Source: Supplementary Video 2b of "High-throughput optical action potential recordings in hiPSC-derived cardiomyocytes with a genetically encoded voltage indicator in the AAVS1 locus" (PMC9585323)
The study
The authors work with human induced pluripotent stem cell (hiPSC) lines carrying a voltage indicator, VSFP, driven by the CAG promoter in the AAVS1 locus. They differentiate them into heart muscle cells and test the indicator in flat cultures and in 3D patches.

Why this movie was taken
It belongs to the 3D part. Day-15 ventricular cardiomyocytes were seeded onto decellularized pig left-ventricle slices (cut at 300 µm). After 7 days the slices went into biomimetic chambers with 1 mN preload and 0.5 Hz electrical pacing for 2 weeks. The patch is filmed live at day 21 after reseeding. Red is the RFP (mRuby2) part of VSFP, which also carries a green protein, Clover; energy transfer between them depends on membrane voltage. A companion movie shows GFP. Single panel; scale bar 50 µm. Frame interval, whether pacing was on during filming, and whether the line is homozygous or heterozygous are not stated.

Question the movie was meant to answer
How is the red reporter signal distributed over the patch, and does the patch's shape, position or brightness change over time?

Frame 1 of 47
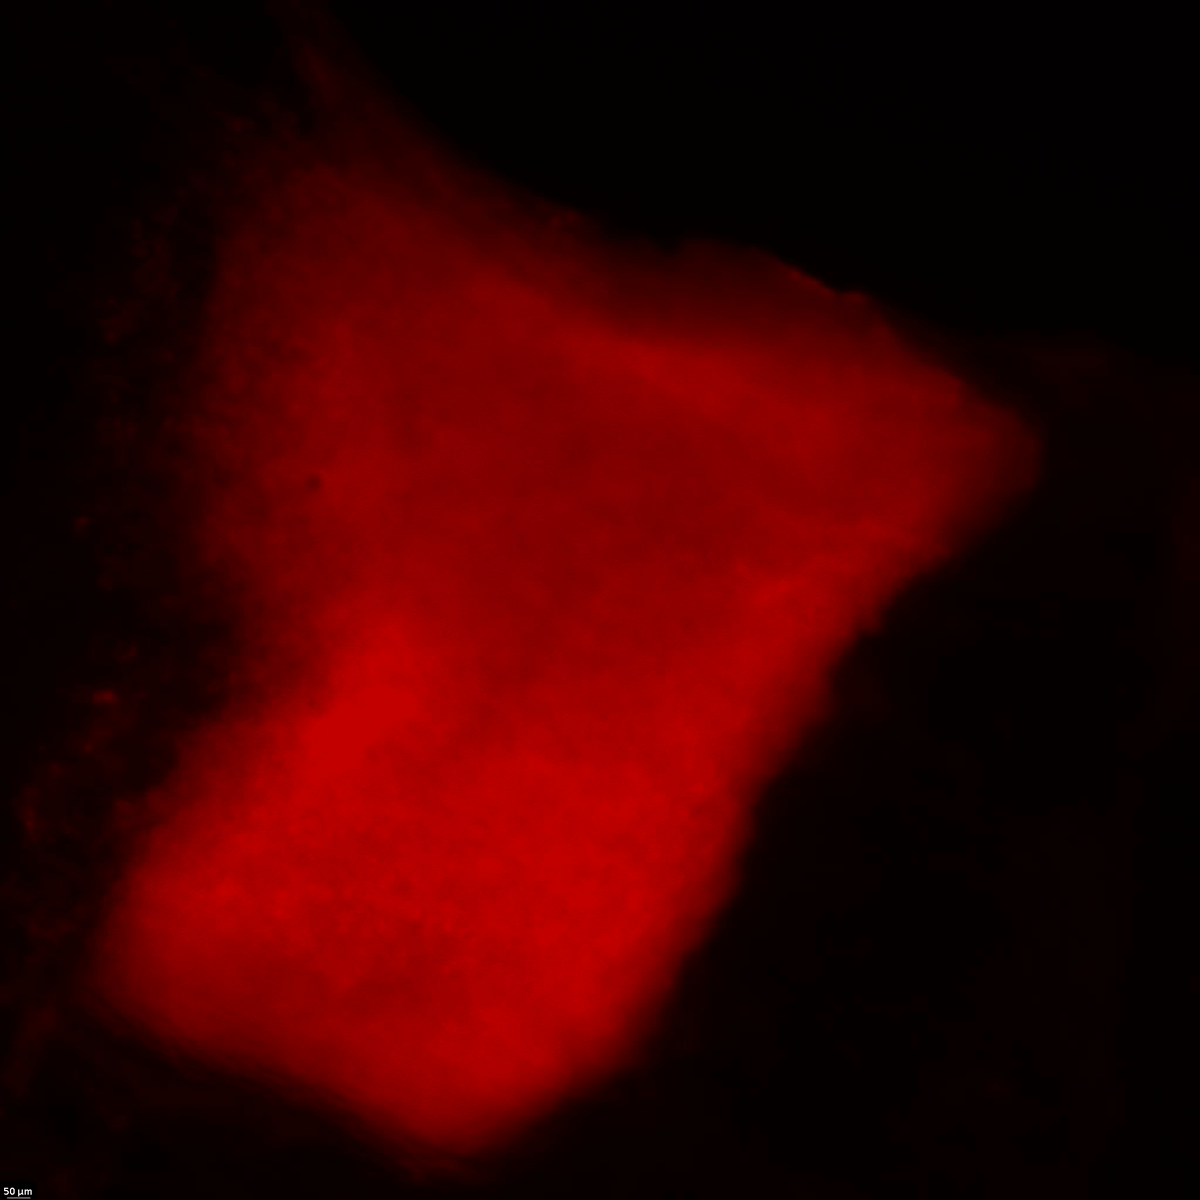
The patch is a sheet of human ventricular cardiomyocytes living on the collagen-rich scaffold of pig left ventricle, stripped of its own cells. In working heart muscle, an action potential spreads through gap junctions, opens calcium channels and triggers calcium release, and the sarcomeres then shorten and pull on the matrix. Each cell carries VSFP, whose voltage-sensing domain sits in the membrane. In related Clover–mRuby2 sensors, depolarization raises energy transfer, so mRuby2 brightens slightly while Clover dims. The movie can therefore test whether the reporter persists in 3D tissue and whether the patch beats, which should show as rhythmic displacement and perhaps small brightness changes.

At this moment, mRuby2 signal fills a continuous, roughly 2 mm piece of tissue, consistent with widespread reporter expression three weeks after reseeding. It is strongest toward one end and along a flank, weaker through the middle of the other half, and faint at a thin margin. Denser or thicker cell layers probably explain this better than voltage differences, since out-of-focus light sums through the depth and hides single cells. Sparse specks beside the patch may be loosely attached cells or fragments. One frame cannot show whether the muscle is contracted or relaxed.

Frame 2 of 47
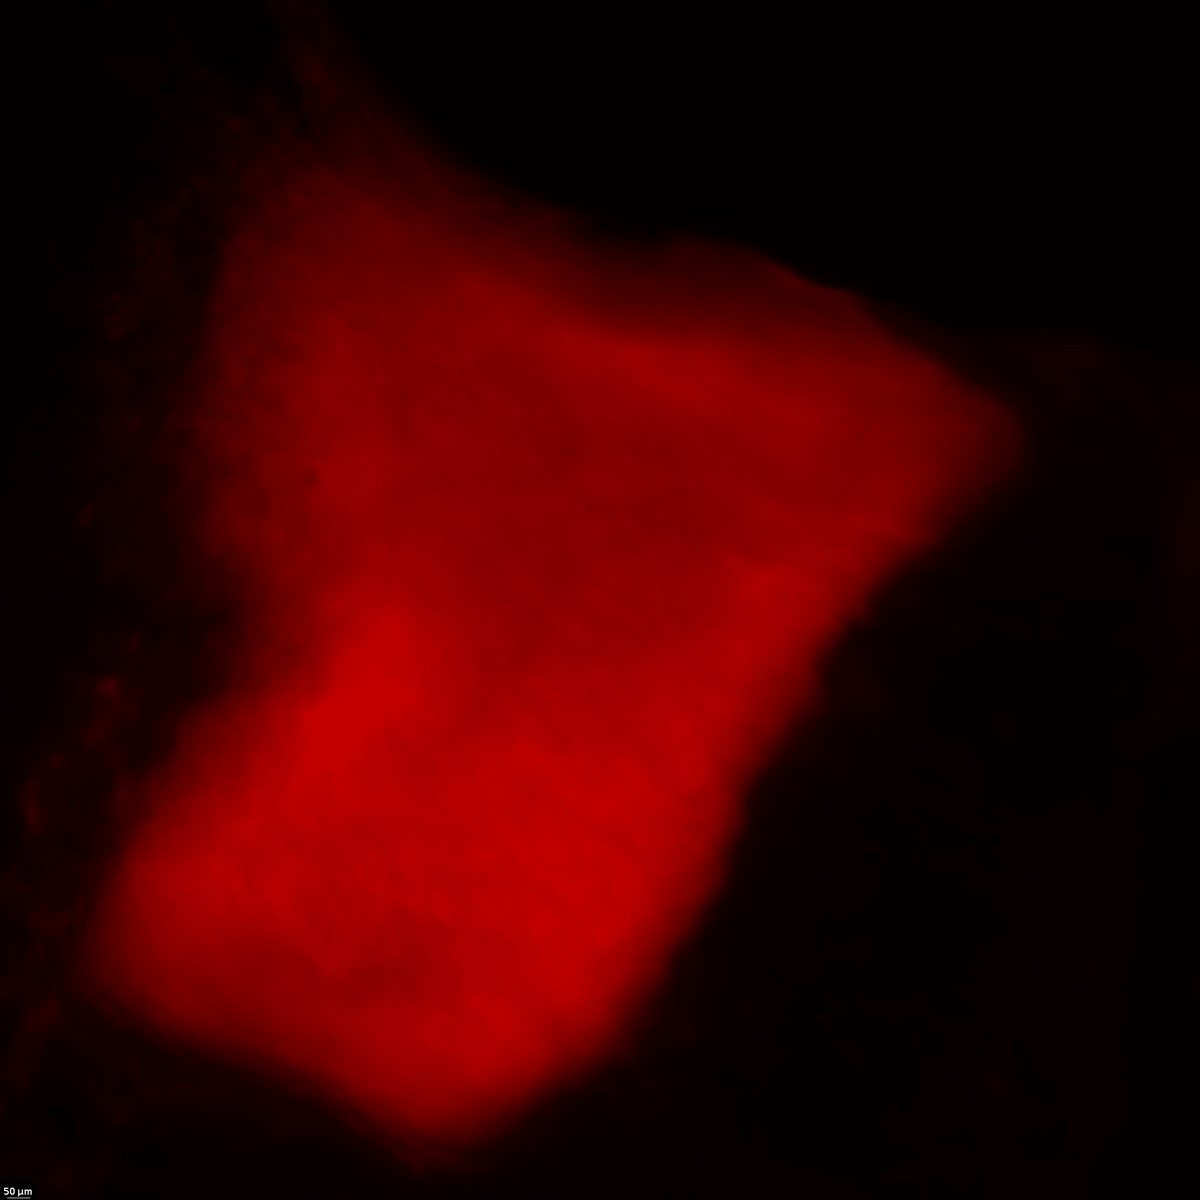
The patch has probably begun to contract: cardiomyocytes shortening together pull the scaffold inward and the tissue inside the patch draws closer together. The long, straight flank moves toward the interior by about 30 µm, the adjacent corner by roughly 40–55 µm, and the lower rim by about 20–25 µm. The upper half shortens about 2% along one axis and 1.5% along the other, which simple drift cannot do. The lower half shortens less, by about 1.6% across its width, and mostly shifts: its opposite flank moves or blurs outward by 20–35 µm instead of closing in. The specks beyond that flank slide about 15 µm along it toward the upper end, with the neighbouring tissue, so they may sit on matrix tethered to the muscle. The first frame therefore probably caught a more relaxed state.

Fine texture and the sharp upper margin also blur, so the tissue may be lifting out of focus or moving during the exposure. The broad mRuby2 pattern persists; the upper half brightens by about 2% while the patch as a whole loses slightly more than 1%, changes this small that motion and focus could produce. Whether this is a beat depends on the tissue relaxing back.

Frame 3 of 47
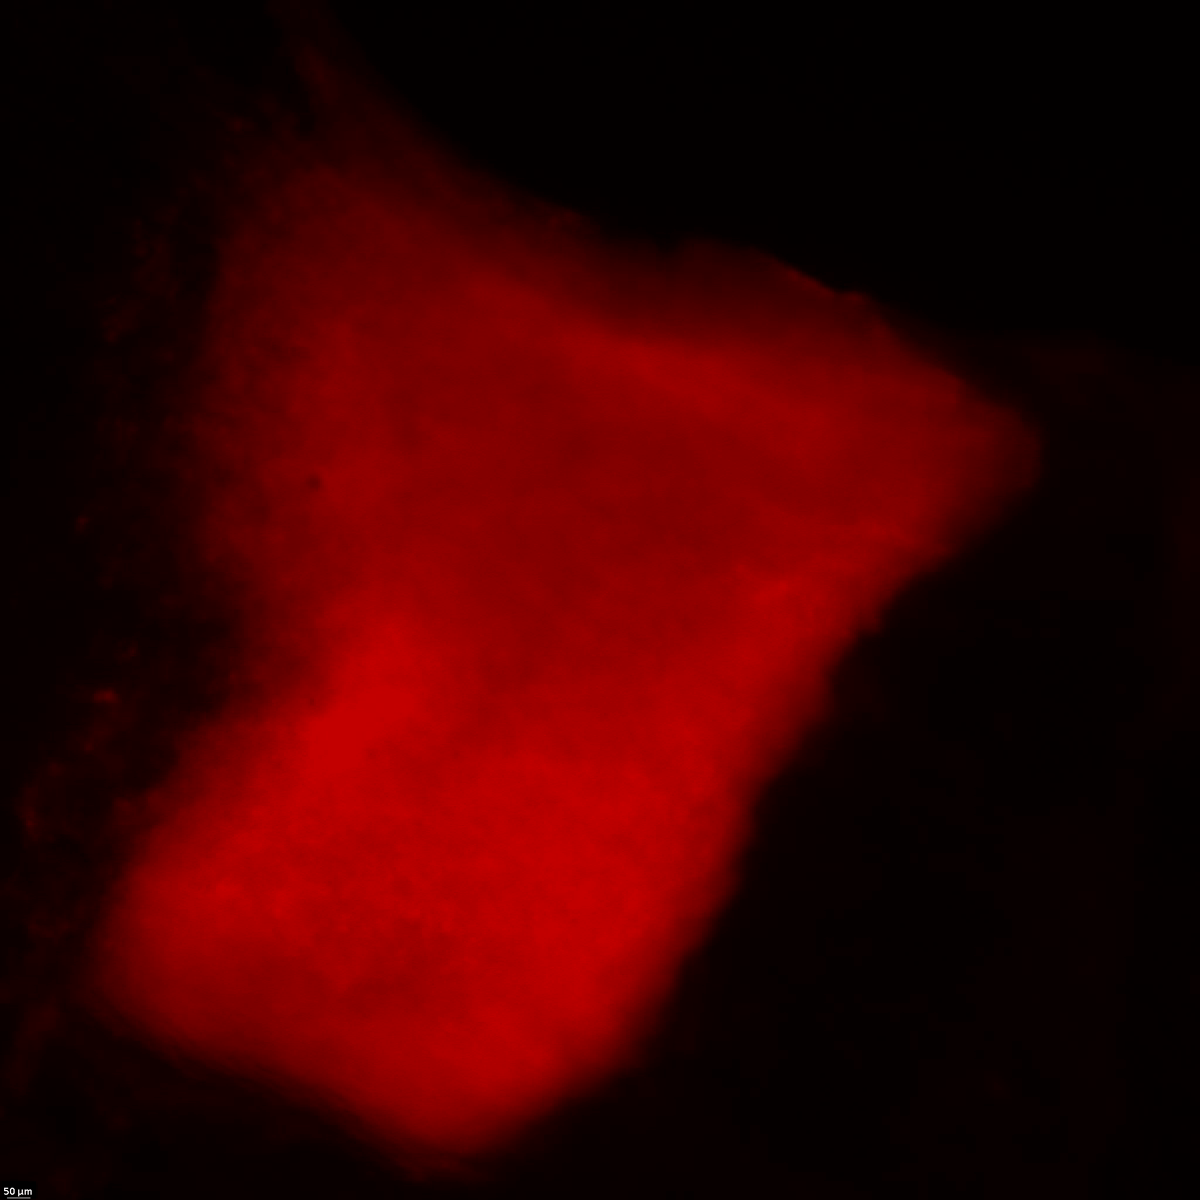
The patch is now relaxing, which supports reading the previous inward pull as the shortening phase of a beat. The long flank swings back outward by roughly 30 µm, the adjacent corner re-extends by 40–55 µm, and the lower rim drops by about 20–25 µm. The opposite flank of the lower half draws back in, and the specks beyond it slide about 15 µm toward the lower end, reversing their earlier movement, as expected if they are mechanically linked to the patch. Nearly every tracked part lies within about 5 µm of its place in the first frame. Steady drift would not reverse like this, although one reversal does not establish a rhythm.

In cardiomyocytes, relaxation follows when SERCA returns calcium to the sarcoplasmic reticulum and the sodium–calcium exchanger exports the rest, letting cross-bridges detach. The stretched collagen scaffold probably then helps lengthen the tissue by elastic recoil. Fine texture and the upper margin sharpen again, so the earlier blur came with the contraction rather than from lost cells or reporter. The mRuby2 pattern returns with the tissue, with no clear brightness change attributable to voltage.

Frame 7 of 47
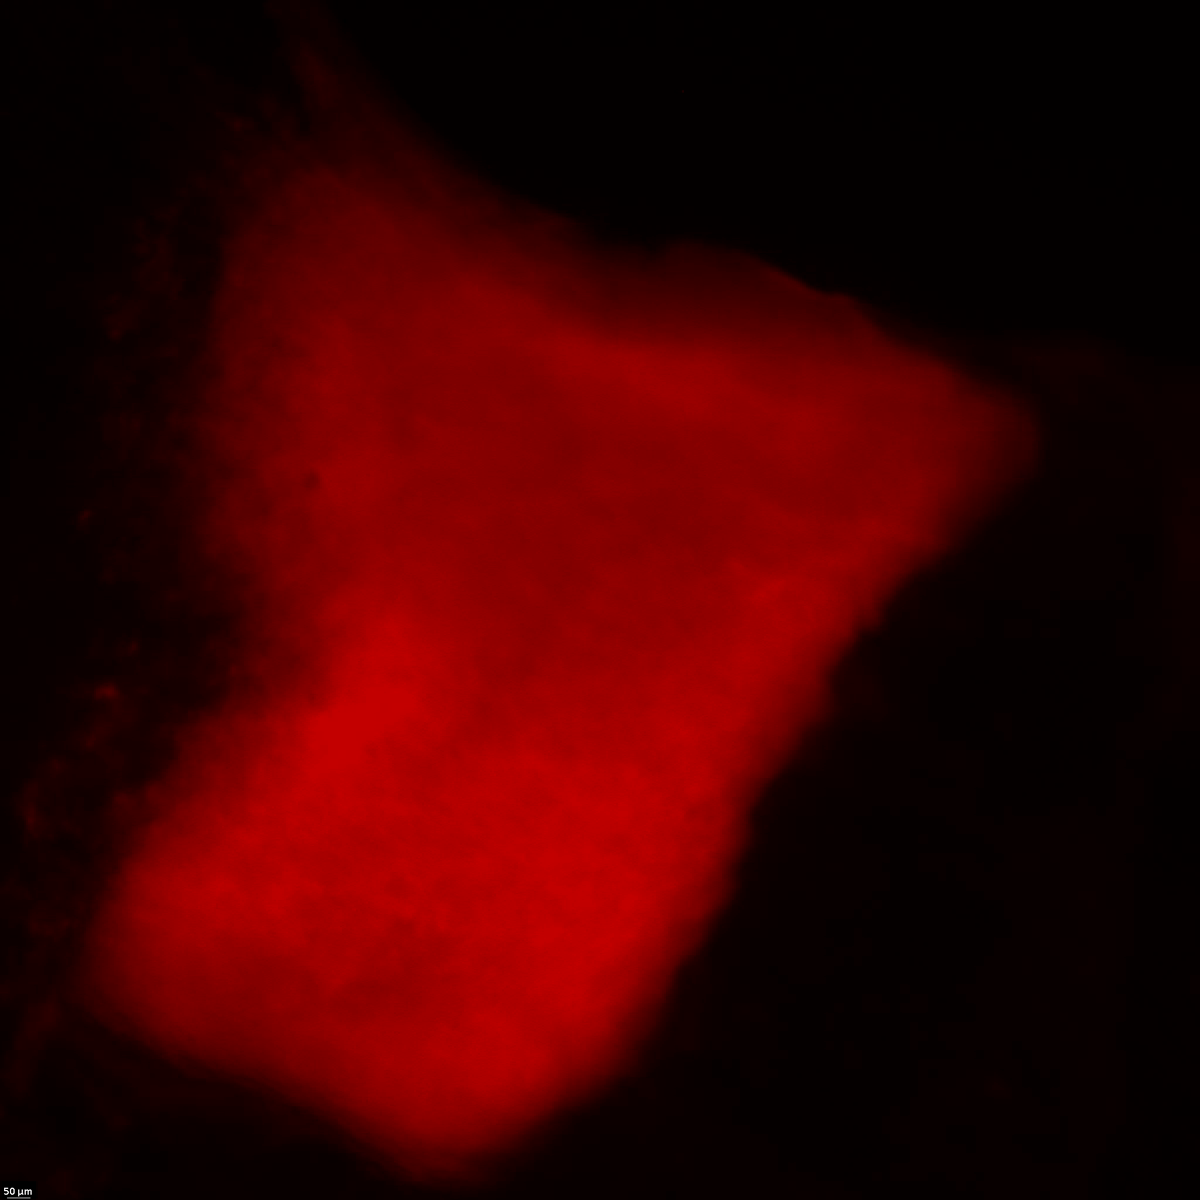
The muscle in the upper half is shortened again while the lower half is not, so the two ends of the patch are out of step within a beat. Tissue along the upper margin has slid about 35 µm toward the opposite flank, as far as in the first pull, and a streak inside has moved about 25 µm the same way. The upper half is compressed by about 3% in area, close to the earlier pull. Yet the long flank and its notches lie within a few micrometres of rest, and the lower end is slightly stretched, its rim spreading or blurring outward by 10–20 µm. Specks beyond the opposite flank have slid about 9 µm toward the upper end.

The patch lay at rest in the three frames between, so this movement began within the last interval. It could be an early stage, with the upper muscle leading, or a late one, with the lower muscle already relaxed. Softer texture suggests tilt as well, which could exaggerate the spreading rim. mRuby2 rises by about 0.5% in the upper half and falls by about 1% in the lower, which follows compression and stretch and does not isolate voltage.

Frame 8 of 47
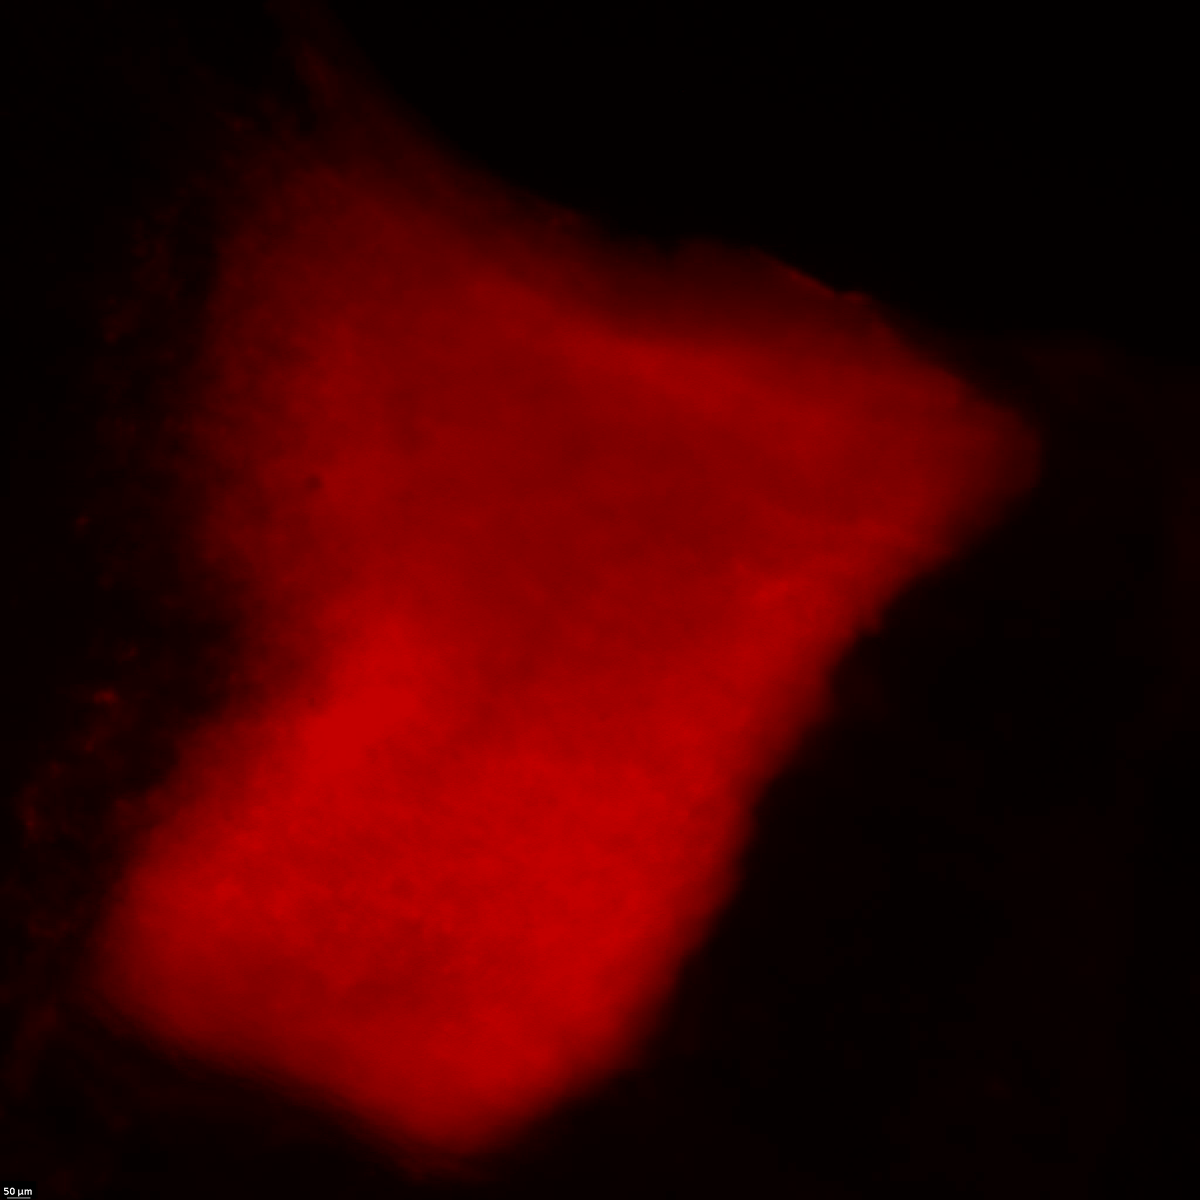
The muscle of the upper half lets go and the patch is back at rest. The upper margin slides back about 35 µm toward the free corner, the streak inside the flank follows by about 25 µm, and the lower rim draws in by 10–20 µm, while the notched long flank hardly needs to move. Specks beyond the opposite flank slip about 9 µm toward the lower end. Afterwards the tracked tissue lies within a few micrometres of its earlier resting place, so this was a reversible regional shortening, not drift or remodelling.

The previous frame therefore probably caught late relaxation, with cross-bridges still attached in the upper half after the lower half had let go. An early stage is not excluded, because a full pull and release could hide between two frames. Margins and fine texture sharpen as the sheet flattens. The mRuby2 pattern is unchanged, and its small shifts are no larger than motion and focus could produce.

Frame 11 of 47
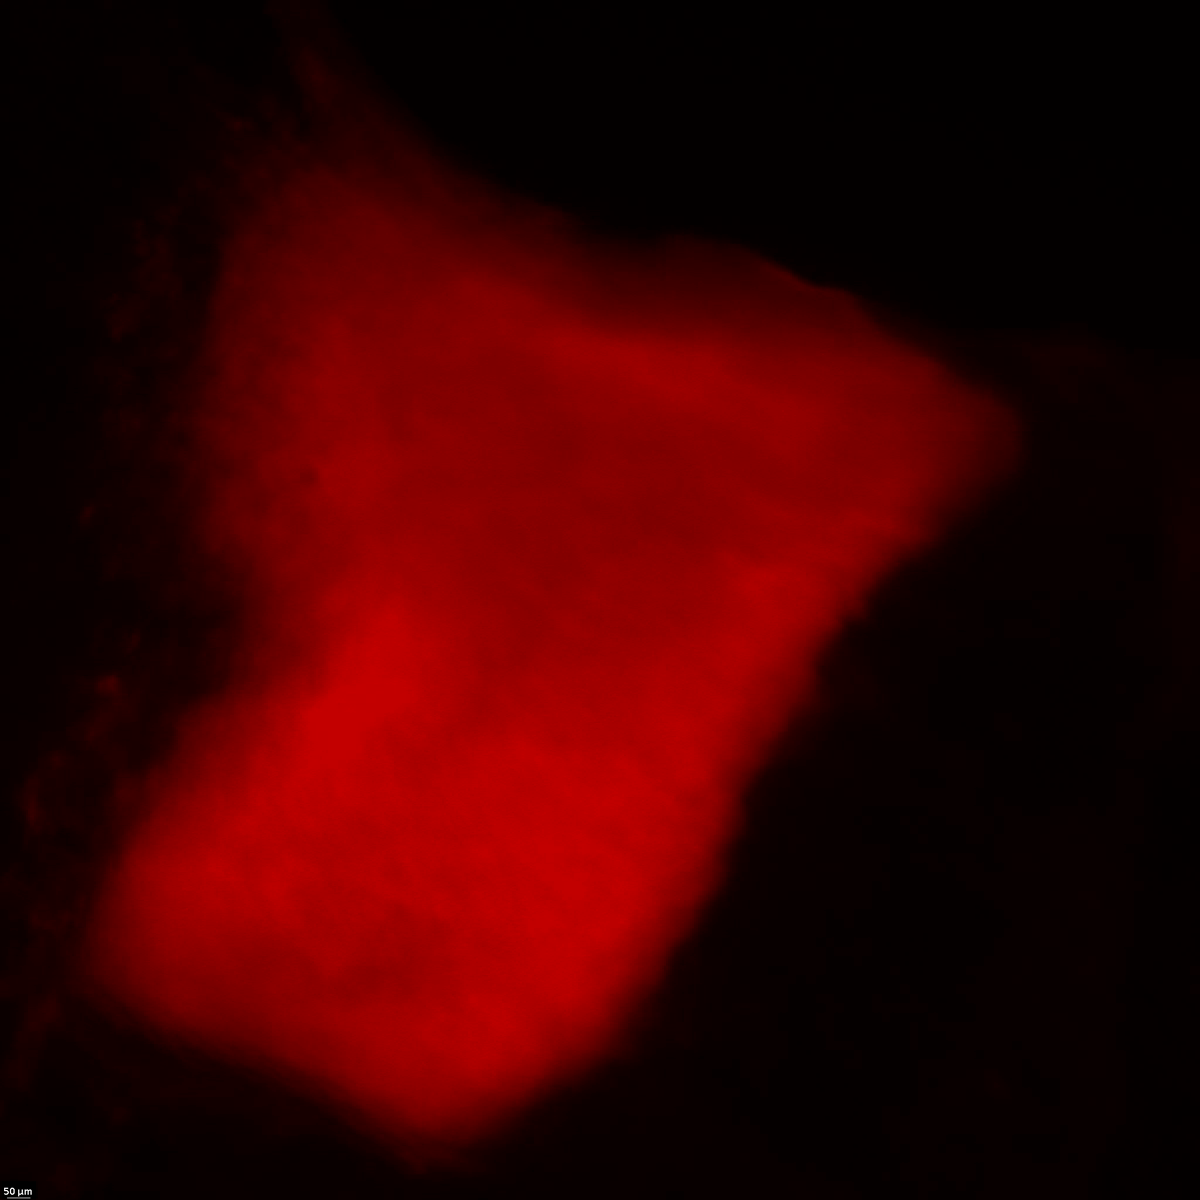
The patch contracts again: cardiomyocytes in the broader upper half shorten together, pulling the notched flank inward by 35–40 µm and the free corner by 50–65 µm. The upper margin slides about 45 µm toward the opposite flank, whose tissue mainly slides 15–20 µm toward the upper end. The upper half is compressed by about 5% in area, more than in the first pull. The patch was still at rest one frame earlier, so the movement developed within one interval, and this repeat strengthens the case for beating.

The lower half both shortens and is carried along. Its texture shortens about 2% across, but its outline hardly narrows: the long flank moves in by about 30 µm while the opposite flank moves or blurs outward by 25–40 µm, and the lower rim rises by 20–25 µm. Uneven cell alignment or anchoring to the scaffold could cause this. Specks beside the patch slide about 20 µm toward the upper end with it. Softer texture and upper margin again accompany the pull. In the upper half mRuby2 brightens by about 2%, in the direction expected for depolarization, but compression and focus could do the same.

